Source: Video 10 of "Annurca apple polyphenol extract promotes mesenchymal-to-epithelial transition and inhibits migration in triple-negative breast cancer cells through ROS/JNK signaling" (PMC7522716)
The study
The authors scratch confluent monolayers of human triple-negative breast cancer cells with a pipette tip, film the cell-free wound by time-lapse microscopy, and test what APE does to cell migration and cell form, and whether reactive oxygen species (ROS) and the kinase JNK are involved.

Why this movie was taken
It is the APE-alone condition in a set of four MDA-MB-231 movies; the others are an untreated control, and APE after pretreatment with the ROS scavenger NAC or, according to the paper's text, with the JNK inhibitor SP600125. Here the cells were given APE at 200 µM catechin equivalent after scratching, with no pretreatment. One field of view, phase contrast, 5x objective, greyscale; there is no fluorescent marker. The cell-free wound runs vertically between two cell sheets. Frames are 20 min apart, with a printed clock from 00:00 to 28:00 h:m. Scale bar 200 µm. Cells were kept at 37 °C and 5% CO2.

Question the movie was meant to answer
How do the wound edges, the cell-free area and the cells change over time in the presence of APE?

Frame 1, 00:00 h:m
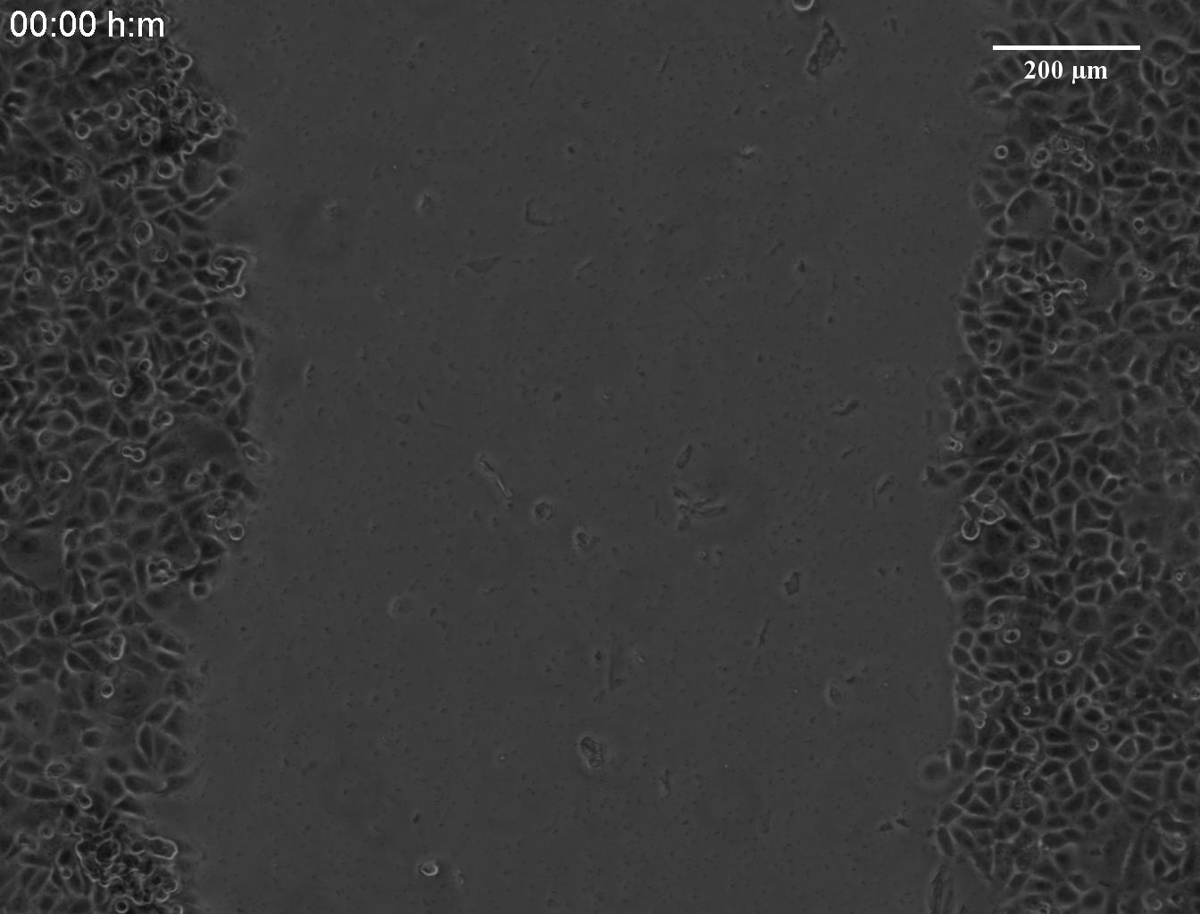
Two sheets of MDA-MB-231 cells, a mesenchymal-like triple-negative breast cancer line, face each other across a strip that the pipette tip has just stripped of cells. Losing neighbours on one side normally frees edge cells to polarise: Rac-driven actin polymerisation pushes a lamellipodium onto the open substrate, integrin adhesions give it grip, and actomyosin contraction pulls the rear along. These cells have weak cadherin junctions, so in other work they tend to enter wounds loosely, often as individuals, rather than as a tight epithelial sheet. Over 28 h division could also help fill the gap. The movie probes whether that programme survives APE. In earlier work APE raised ROS and activated JNK in this line, although it acted as an antioxidant in non-tumorigenic MCF10A cells (PMC6736874); JNK affects adhesion, the cytoskeleton and survival.

At time zero migration has not visibly begun. The gap is roughly 1 mm wide and holds only scattered remnants, probably scraped-off debris. The sheets behind it are close-packed, polygonal, spread cells, so most are still well attached, and few edge cells show a clear protrusion. A few much larger, very flat cells lie among them on both sides, too early for APE to have made them. The rounded, phase-bright cells on the sheets, clumped in places along the margin, could be scratch-damaged, loosely attached, dying or mitotic; this single frame cannot separate these, nor show any APE effect yet.

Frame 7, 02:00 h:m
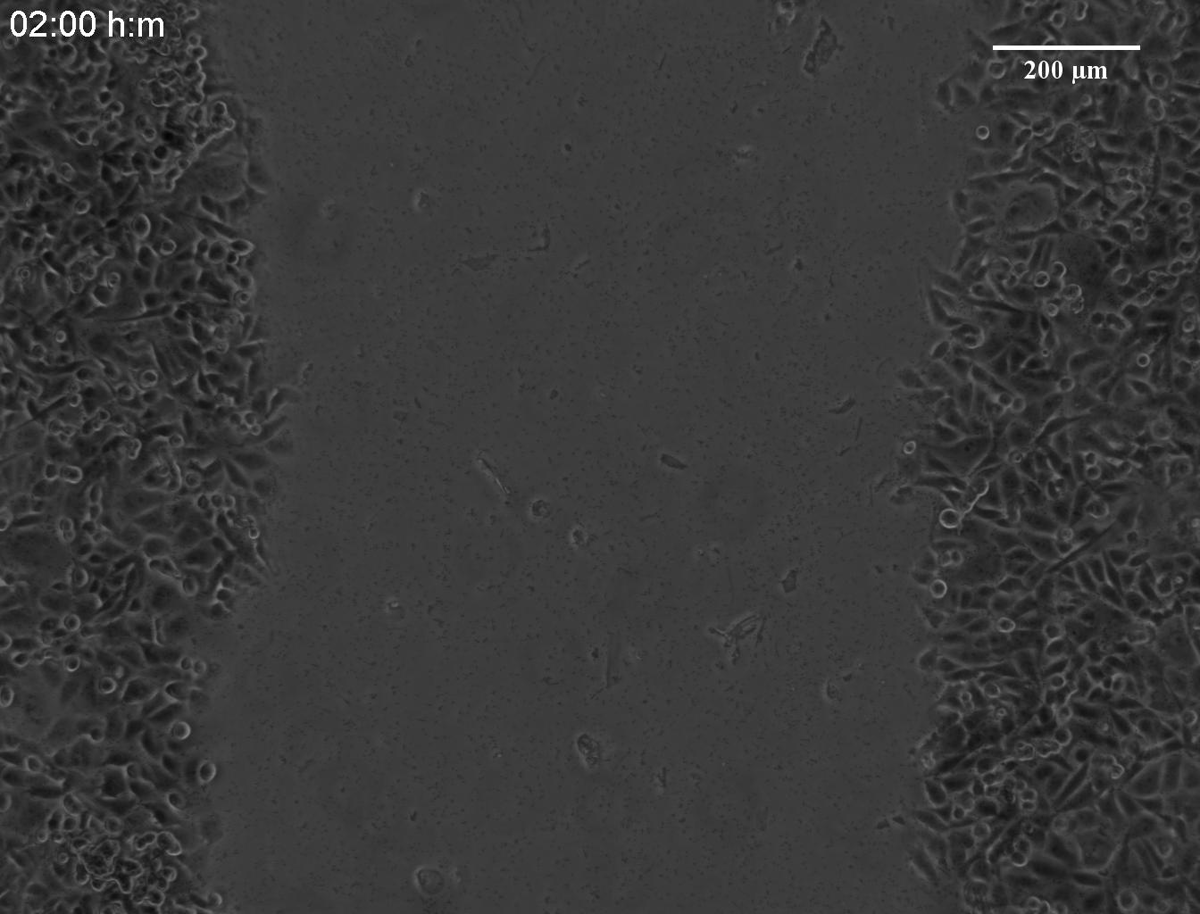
The edge cells have begun to migrate, so APE has not blocked the first response to open space. By 2 h both sheets have moved in by roughly 15–50 µm, unevenly along their length, and the once fairly smooth margins are serrated with tapered single cells and small groups pointing into the gap. That loose front fits the weak cell–cell adhesion of this line, with protrusion probably driven by Rac and actin; the gap is still more than 800 µm wide.

Cells deep in the sheets also change. Their cobblestone packing gives way, most clearly after the first hour, to narrower, angular or spindle-shaped cells with more distinct outlines, and more cells appear rounded and phase-bright. Because this reaches far behind the wound, loss of neighbours alone is unlikely to explain it. Cells everywhere change unusually far between 01:40 and 02:00, and do so at the same clock time in the two companion movies given an inhibitor before APE. A shared disturbance, such as handling or an unrecorded pause, may therefore add to any effect of APE or the medium change. The rounded cells could be dividing or losing adhesion, and this movie alone cannot assign the shape change to APE.

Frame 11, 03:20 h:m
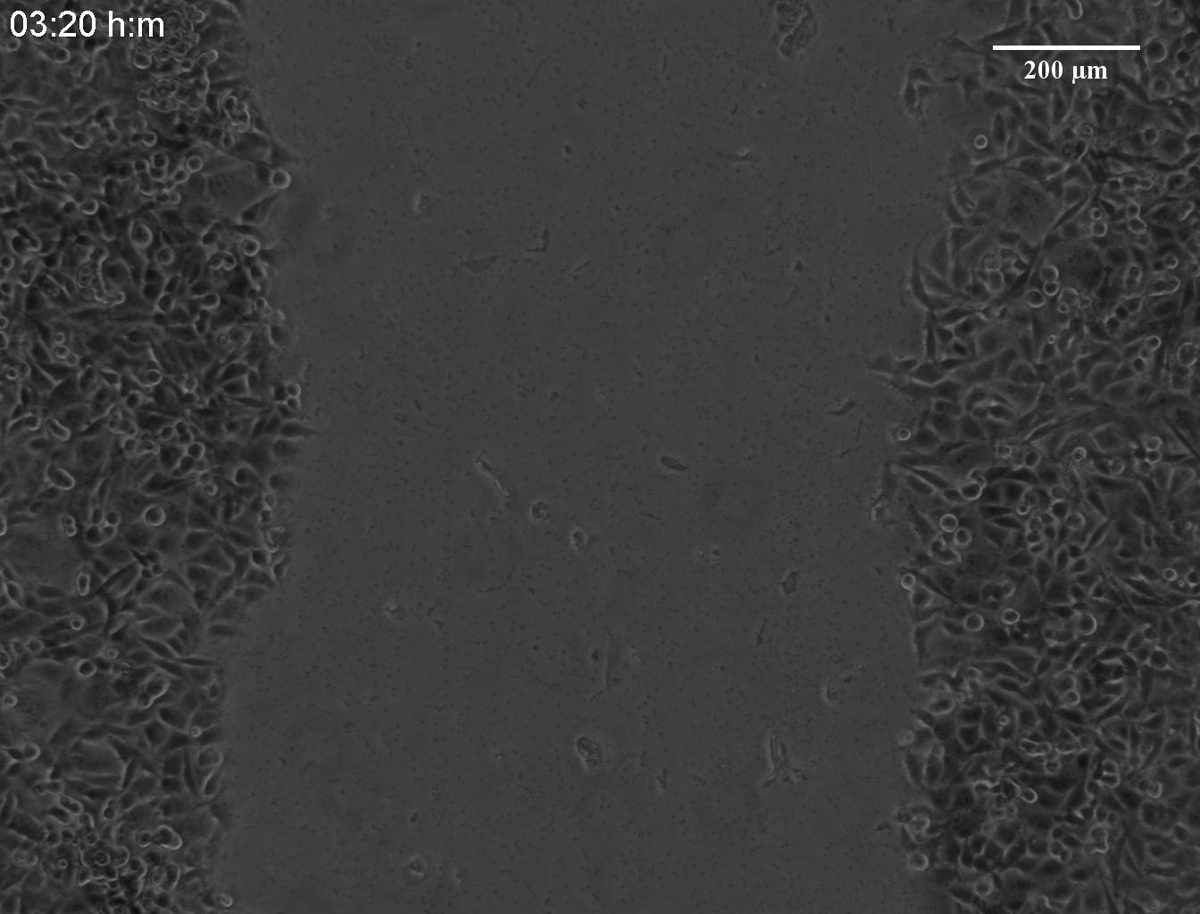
The wound edges now migrate faster under APE than in the first two hours, still unevenly. The average gap closes at about 37 µm per hour, against about 29 before. Over 80 min most of both margins gain about 20–40 µm, whereas the top of the right-hand sheet barely advances, so the gap is still roughly 780 µm at its narrowest. Pointed cells lead, and near the top of the right-hand sheet a few are starting to separate from the cells behind, which fits weak cadherin contacts. Individual cells are probably polarising and pulling, with little coordination along the front.

Some edge cells round up instead of protruding. On the left margin one is a single phase-bright sphere at 02:20–02:40 and a small cluster of round cells from 03:00, which suggests mitosis, although neighbours rounding beside it would look similar. Higher up, a tapered tip is replaced by a round cell between 03:00 and 03:20; this could be mitotic rounding or loss of adhesion. Deeper cells remain angular and spindle-shaped, with many rounded cells but no obvious mass detachment.

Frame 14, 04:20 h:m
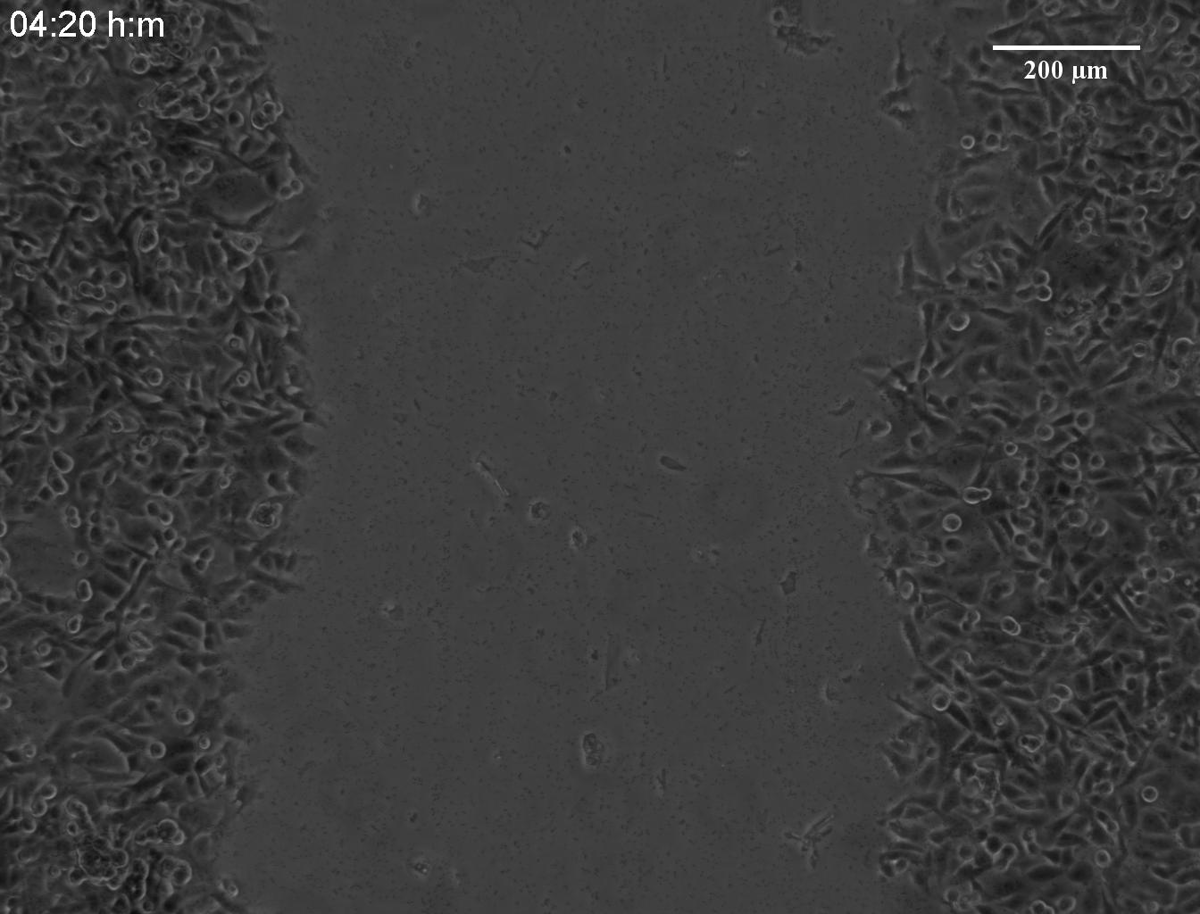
The cells keep invading the wound under APE at about the same modest pace. Both fronts gain roughly 15–40 µm in this hour, leaving about 750 µm at the narrowest point. Front cells still act largely as individuals. Midway along the right-hand front, a long spindle cell holds its axis toward the gap behind a thin spread rim, as expected of a polarised cell with a protruding lamellipodium. Near the top of that sheet, a multipolar cell or small cluster moves further from its neighbours, supporting weak cell–cell cohesion.

Rounding does not always stop movement: one phase-bright edge cell travels about 30 µm into the gap while becoming oval. It could be crawling with weak adhesion or being pushed or towed. The rounded cell on the upper left margin now looks like a close pair, which favours mitosis without proving it. Another near the right front stays spherical all hour, so delayed mitosis or poor adhesion remain possible. Deeper cells stay angular, without mass detachment.

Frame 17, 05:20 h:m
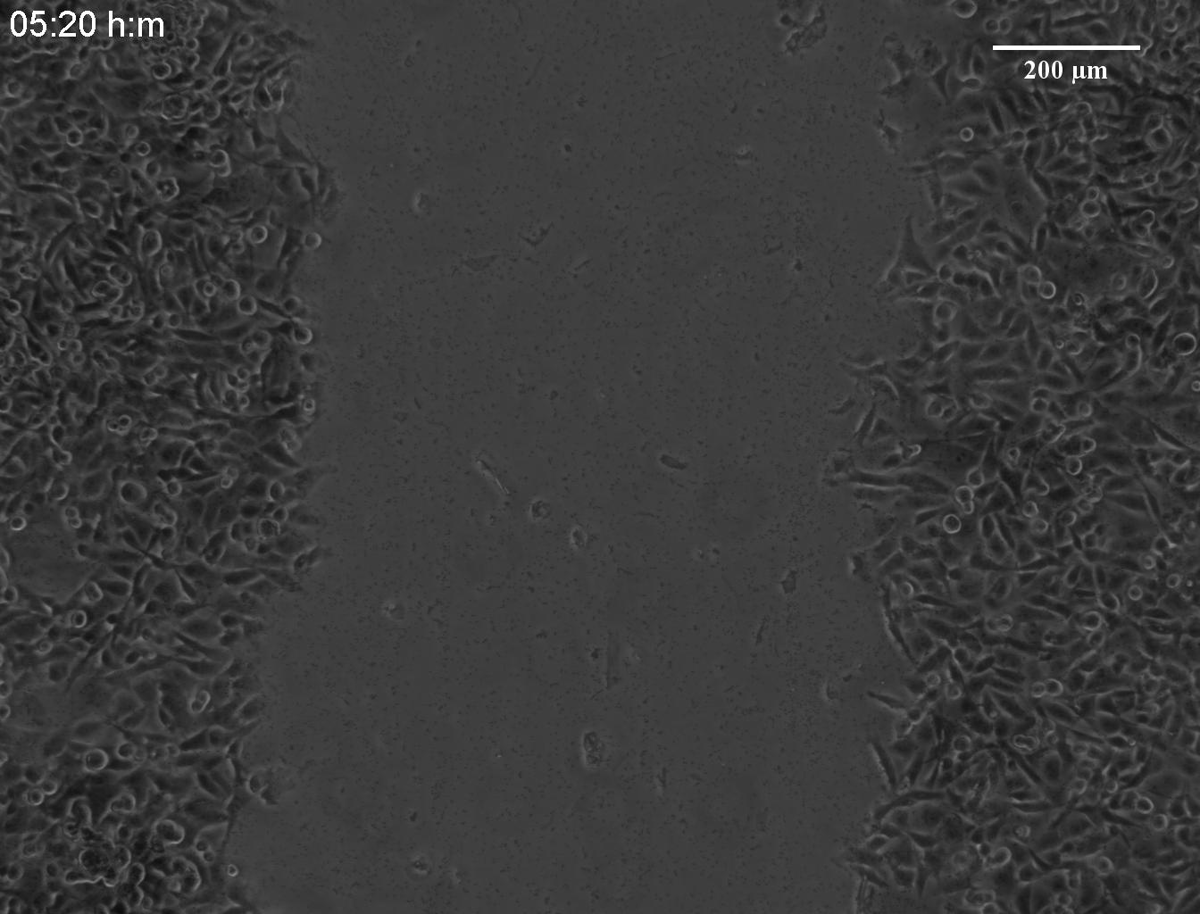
The cells keep migrating into the wound under APE, both fronts gaining on average about 20 µm in the hour. On the right, protruding cells gain roughly 20–50 µm at several points: the spindle cells midway along hold long, parallel axes toward the gap, and higher up a narrow edge cell has broadened into a triangular, well-spread one. The loose group near the top has split into separate cells, again fitting weak cohesion. The left front advances most near its top and least in its middle, leaving about 690 µm at the narrowest.

Rounding has different outcomes. The close pair on the upper left margin is replaced by spread cells by 04:40, which strongly suggests a completed division, and the oval cell that had moved into the gap on the right is gone by then, with spread cells in its place. Two other left-edge cells lose their leading shape: one tapered tip becomes a sphere by 04:40, and a cell with a long process rounds by 05:00. Neither has respread by 05:20. Both had polarised first, so rounding interrupts their migration; mitosis or adhesion loss could explain it. The sphere just behind the middle of the right front also persists in place, which makes a brief, normal mitosis less likely and suggests mitotic delay or poor adhesion.

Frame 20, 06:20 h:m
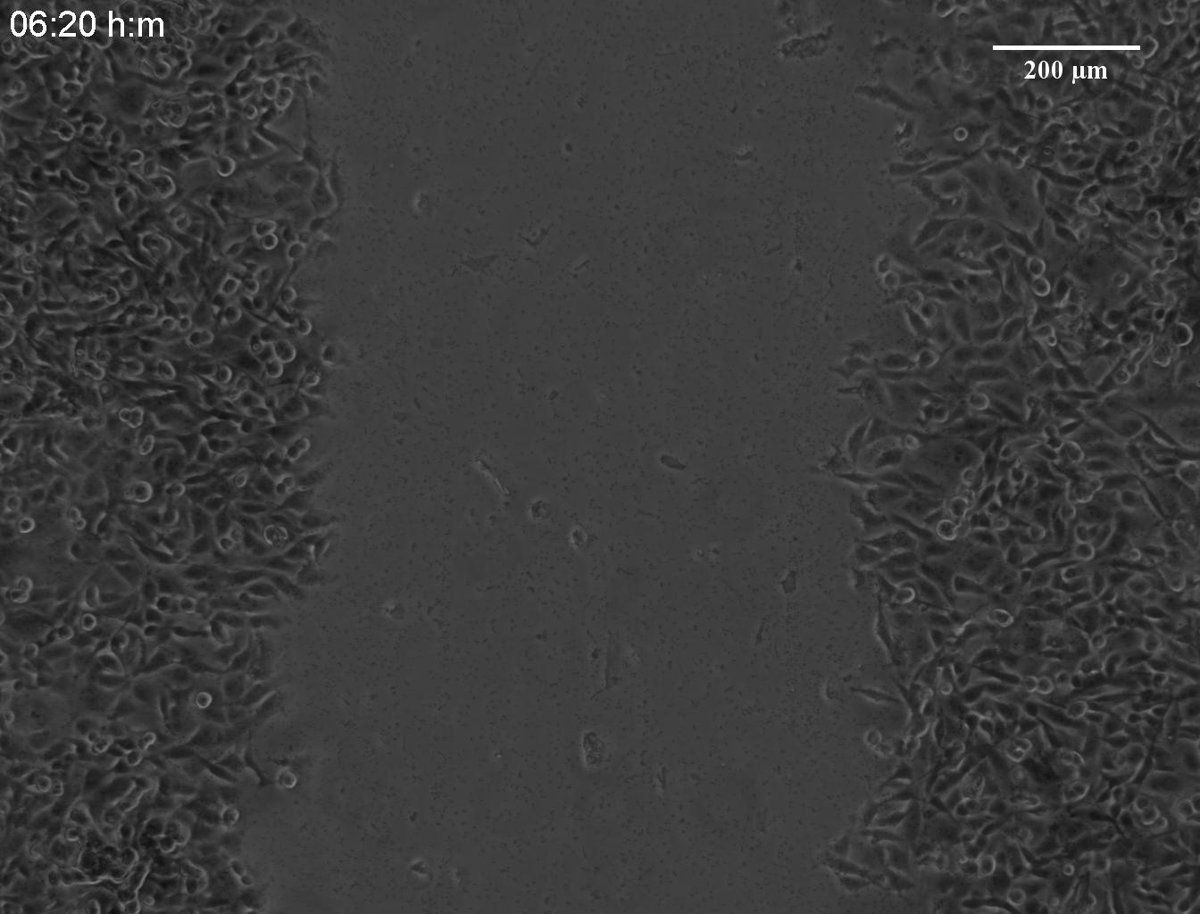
The cells still migrate under APE at nearly the earlier pace, about 35 µm of closure per hour, even though several edge cells round up. Top and bottom cells on the right front advance about 30 µm and the left gains roughly 10–40 µm in places, whereas the spindle group midway along the right front changes shape yet its tip stays put. The gap is still roughly 670 µm at its narrowest. Individual polarity is therefore not always producing movement; the stalled protrusions may be failing to hold adhesions or generate traction.

Several leading cells lose their spread form. On the right, the triangular cell is replaced by rounded ones by 06:00, and a lower spindle cell shortens by 05:40, is round by 06:00, then appears two-lobed. Division would fit that last cell, though blebbing or two touching cells could look alike. On the upper left edge, the cell that had drawn in its long process gives way to two small bodies by 05:40, and no sphere remains there by 06:00, which again suggests division. A branched cell low on the left rounds while advancing slightly. The sphere behind the right front persists, still favouring mitotic delay or poor adhesion. Without the control, none of this can be assigned to APE.

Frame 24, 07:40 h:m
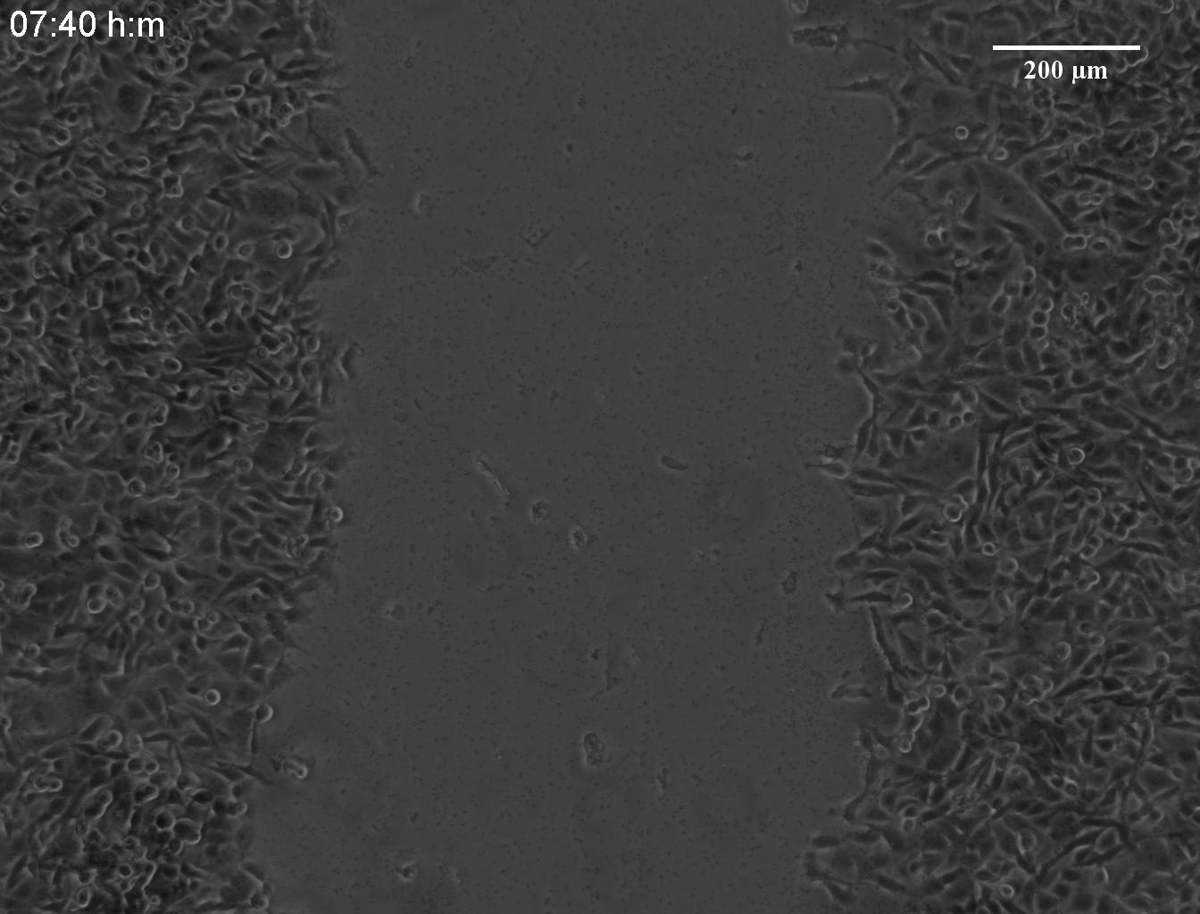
Under APE the cells keep creeping into the wound, but each leading cell advances in fits and starts. The leading spindle midway along the right front, stationary earlier, extends about 30 µm by 07:20. By 07:40 its tip has drawn back slightly while its body thickens and brightens, so contraction probably pulled in a weakly anchored protrusion. Parallel spindle cells just below gain about 25 µm, and a slender cell high on the left roughly 50 µm. The narrowest gap is now about 630 µm.

Some rounding proves reversible. The two-lobed cell low on the right edge becomes flatter and irregular, and a round left-edge cell gives way to a spread one. Exit from mitosis or regained adhesion would explain both better than death. A spindle cell above the two-lobed one loses its rear process, contracts by 07:20, then elongates again, now apart from the sheet. Nearby, rounded cells form a bead-like chain, either clustered cells or blebs, and the sphere behind the right front persists.

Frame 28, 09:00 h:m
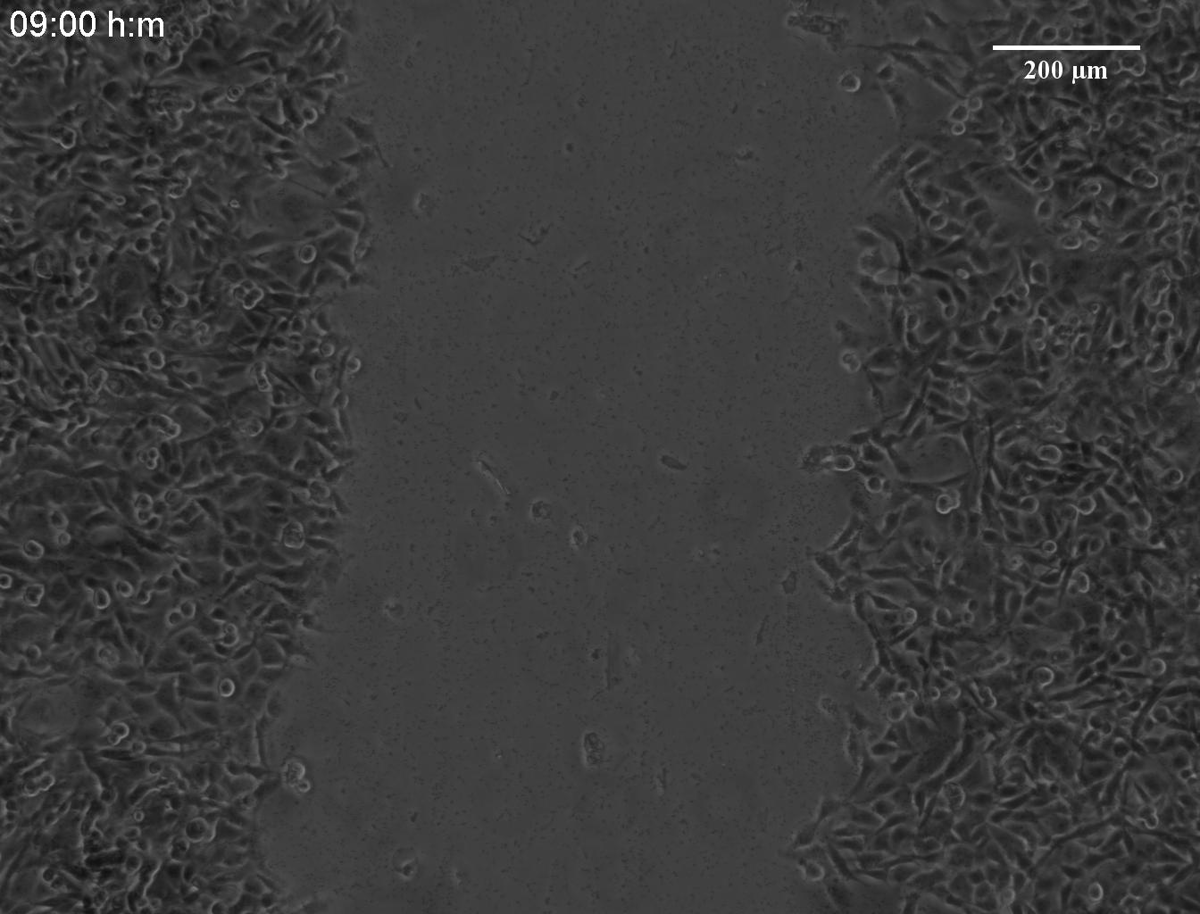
Migration continues under APE but slows to roughly 20 µm of closure per hour, and rounding at the front costs some leading cells their forward reach. The left sheet gains up to about 25–30 µm, whereas much of the right gains only 10–15 µm, leaving roughly 610 µm at the narrowest. The leading cell midway along the right front keeps its outpost but turns bulbous and phase-bright, so its protrusion probably loses adhesion as the cortex contracts. High on that front, a cell with long processes draws them in by 08:40 and is a smooth sphere by 09:00; mitotic rounding fits this at least as well as lost adhesion.

On the left edge, a polarised cell rounds by 08:00; by 08:40 a smaller round body sits there with another nearby, compatible with division but not proof of it. The sphere below it is gone from the margin by 08:20, so it may have respread. Deeper in this sheet, a two-lobed rounded body becomes a four-lobed cluster by 08:40, either blebbing or several round cells touching. Most surrounding cells stay attached, so there is no widespread detachment.

